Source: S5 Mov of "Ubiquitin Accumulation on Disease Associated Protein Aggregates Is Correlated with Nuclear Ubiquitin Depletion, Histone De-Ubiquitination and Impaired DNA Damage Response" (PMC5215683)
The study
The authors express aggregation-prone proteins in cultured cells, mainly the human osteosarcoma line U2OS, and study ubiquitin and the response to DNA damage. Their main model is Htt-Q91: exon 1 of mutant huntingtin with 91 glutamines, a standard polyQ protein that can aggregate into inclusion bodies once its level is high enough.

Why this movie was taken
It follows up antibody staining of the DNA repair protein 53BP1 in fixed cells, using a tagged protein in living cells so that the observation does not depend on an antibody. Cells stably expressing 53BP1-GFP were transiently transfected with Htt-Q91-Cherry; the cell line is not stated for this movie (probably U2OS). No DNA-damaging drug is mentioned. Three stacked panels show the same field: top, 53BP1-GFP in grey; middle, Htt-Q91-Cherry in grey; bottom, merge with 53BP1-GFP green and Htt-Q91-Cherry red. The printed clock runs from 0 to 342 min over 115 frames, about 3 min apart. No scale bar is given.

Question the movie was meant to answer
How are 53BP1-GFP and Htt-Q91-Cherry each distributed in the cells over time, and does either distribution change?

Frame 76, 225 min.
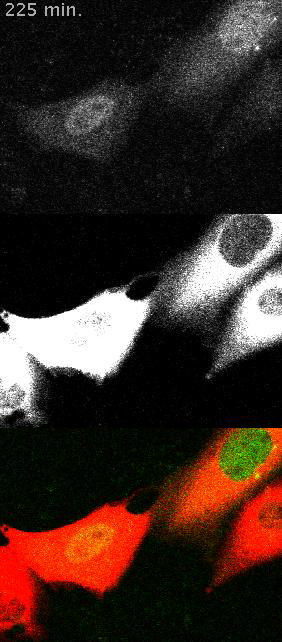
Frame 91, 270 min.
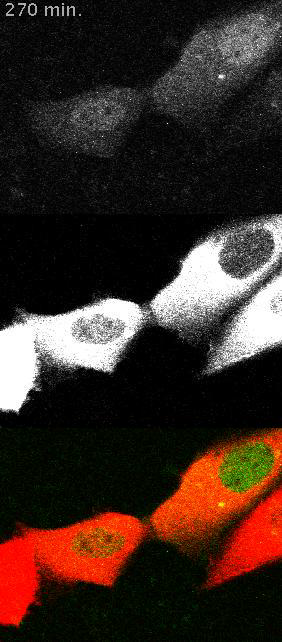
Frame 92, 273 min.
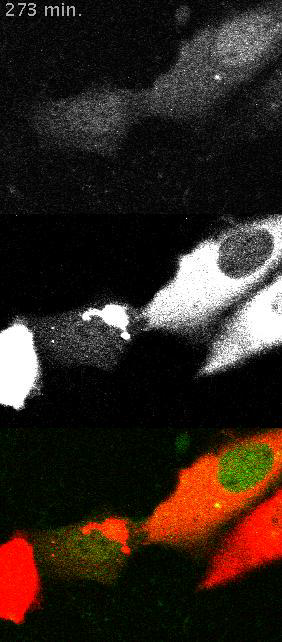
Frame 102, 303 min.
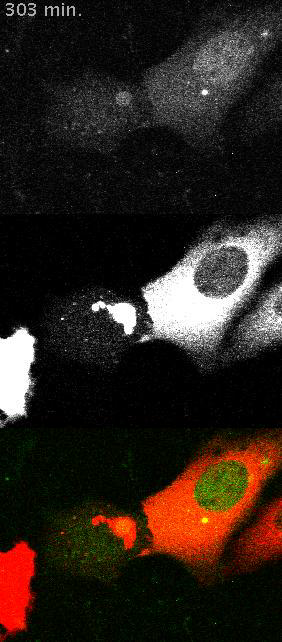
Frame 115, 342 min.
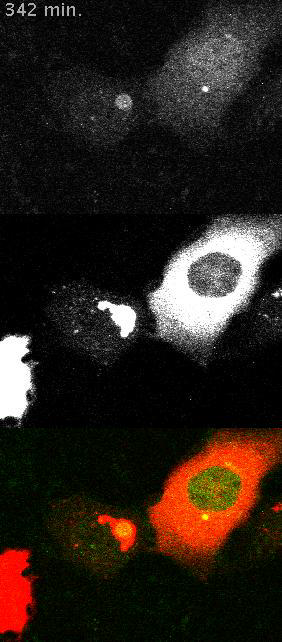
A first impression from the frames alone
The 53BP1-GFP nuclear outline blurs as Htt-Q91 collapses, before any patch is visible on the inclusion. Seen: at frame 91 the nucleus is a clear oval with nucleolar gaps. One frame later, as the soluble Htt-Q91 pool vanishes, its outline and gaps are less crisp, and the excess then drains over about 30 min. The patch is first faintly visible at frames 94-95. The upper cell's nucleus stays delineated over the same interval. Inference: 53BP1 may be released from chromatin, or the envelope may become leaky, before the inclusion captures it, so the inclusion may be a sink rather than the trigger. A focus shift as the cell changes thickness is a real alternative.

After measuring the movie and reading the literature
Nucleus dims before repair protein marks inclusion
In the one cell that could be measured, the nucleus became dimmer in the DNA repair protein 53BP1 two to three frames before the protein could be seen on the forming huntingtin clump, but a change in nuclear shape explains this about as well as a leak.

First, what could not be tested. Whether 53BP1 leaks out, is released from chromatin, or only looks thinner because the nucleus changed shape needs a DNA or lamin marker, an NLS reporter and z-stacks in the same cell. None exists here. The movie gives one measurable cell, and the early loss repeats in 0 of 2 other movies opened, both with other reporters.

What is seen: as soluble Htt-Q91 begins to dim at frame 91, nuclear 53BP1-GFP contrast falls from 37.9-42.8 to 29.4, then 25.2 at frame 92. The brightest pixels, measured without any nuclear mask, fall too, while the neighbour's do not. Excess GFP on the inclusion is absent at frame 93, measurable at 94 and clear at 95. The order is therefore real in this cell: dimming first, visible patch two to three frames later. A faint early patch beside the bright nucleus could escape detection.

The word 'blur' fails. Artificially blurring frame 90 produces a sloping edge; the real nucleus has a flat, dimmer plateau and a steep edge shifted outward. That looks like a wider, dimmer nuclear section. One fit conserves the nuclear signal through frame 93; another loses about a third or more from frame 91. Far cytoplasm shows no clear rise, and residual soluble Htt is still higher over the nucleus than over cytoplasm at frame 92. Against pure reshaping, fitted area barely changes at frames 91-92. I put reshaping at about 45% and partial leakage at about 40%.

Later, GFP really is lost from the imaged plane, but the fall predates the collapse and the patch holds only about 14% of it. The inclusion is a small sink in this plane; where the rest goes is unknown.

In the ubiquitin movie the nucleus keeps its ratio for five frames after collapse while its outline widens. In the NLS-YFP movie the nucleus blebs soon after collapse, but the cytoplasm brightens only much later, unlike the paper's wording.

The clock is unsafe: Fig 6 spans 19 h, implying 10 min per frame, not 3.

The source paper already infers nuclear disruption from the movement of 53BP1; Fig 4D shows weak 53BP1 on a fixed inclusion. Later work finds that cytosolic polyQ inclusions often deform nuclei but seldom rupture them. What remains new is the frame order in one cell, of modest interest until an envelope marker is added.

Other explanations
(1) Partial envelope leak, 53BP1 escaping before capture: about 40%. For: contrast falls before the patch; perinuclear ring rises 34 to 37-40; Htt exclusion seen at f91 is gone later; S6 nuclear blebs soon after collapse; about half of inclusion cells have disrupted nuclei in Fig 6. Against: no clear far-cytoplasm rise; residual soluble Htt is higher in the nucleus than the cytoplasm at f92 (67 vs 35), which a wide-open envelope would even out (cell thickness may contribute); S3 and S6 show no leak at collapse; published cytosolic inclusions seldom rupture nuclei.
(2) Release from chromatin, intact envelope: about 5%. No DNA marker; release alone would not lower the nuclear level.
(3) Plain defocus: about 5%. The blur simulation does not match; upper-cell edge and dot stay sharp.
(4) Inclusion drives export by capture: about 5%. Patch appears later and is small; but a weak patch at f92-93 beside the bright nucleus could be missed.
(5) Bleaching or turnover: contributes to the slow decline that predates collapse, not to the step. The upper-cell box did not fall by f99.
(6) Cherry bleed-through: rejected. Far cytoplasmic GFP does not fall as red drops from saturation.

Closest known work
Nearest opened: PMC5215683 (source): same cell, says 53BP1 leaves through a disrupted nucleus and collects on the inclusion. Left as new: only the frame-level order in one cell and the small captured share. PMC11329780 (opened, passages): live U2OS RFP-NLS; nuclear polyQ aggregates cause blebs and rupture; cytosolic ones give 24% blebbing, 7.7% rupture against 2.0% control, and can deform the nucleus without NLS loss, which fits the shape reading. No 53BP1 order. Not opened: PMC2593798 (abstract; focal lamin B1 distortion by huntingtin aggregates), PMC8882575 (abstract; defective 53BP1 recruitment in Huntington models through RNF168/p62). PMC4381756 (Liu 2015) not available.

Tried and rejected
My earlier preference for leakage (55%) was lowered after the blur simulation and shape tests. Free ellipse fits with different windows disagree on area and total excess after f91, so no swelling factor is claimed. Texture test for nucleolar gaps: noise-limited. Fixed nuclear mask: no values before f91 because red saturation excluded the pixels. First S6 cytoplasm measure mixed in a neighbour; replaced by a local ring. Right-hand cell that collapses later: at the field edge with weak GFP, not measured.

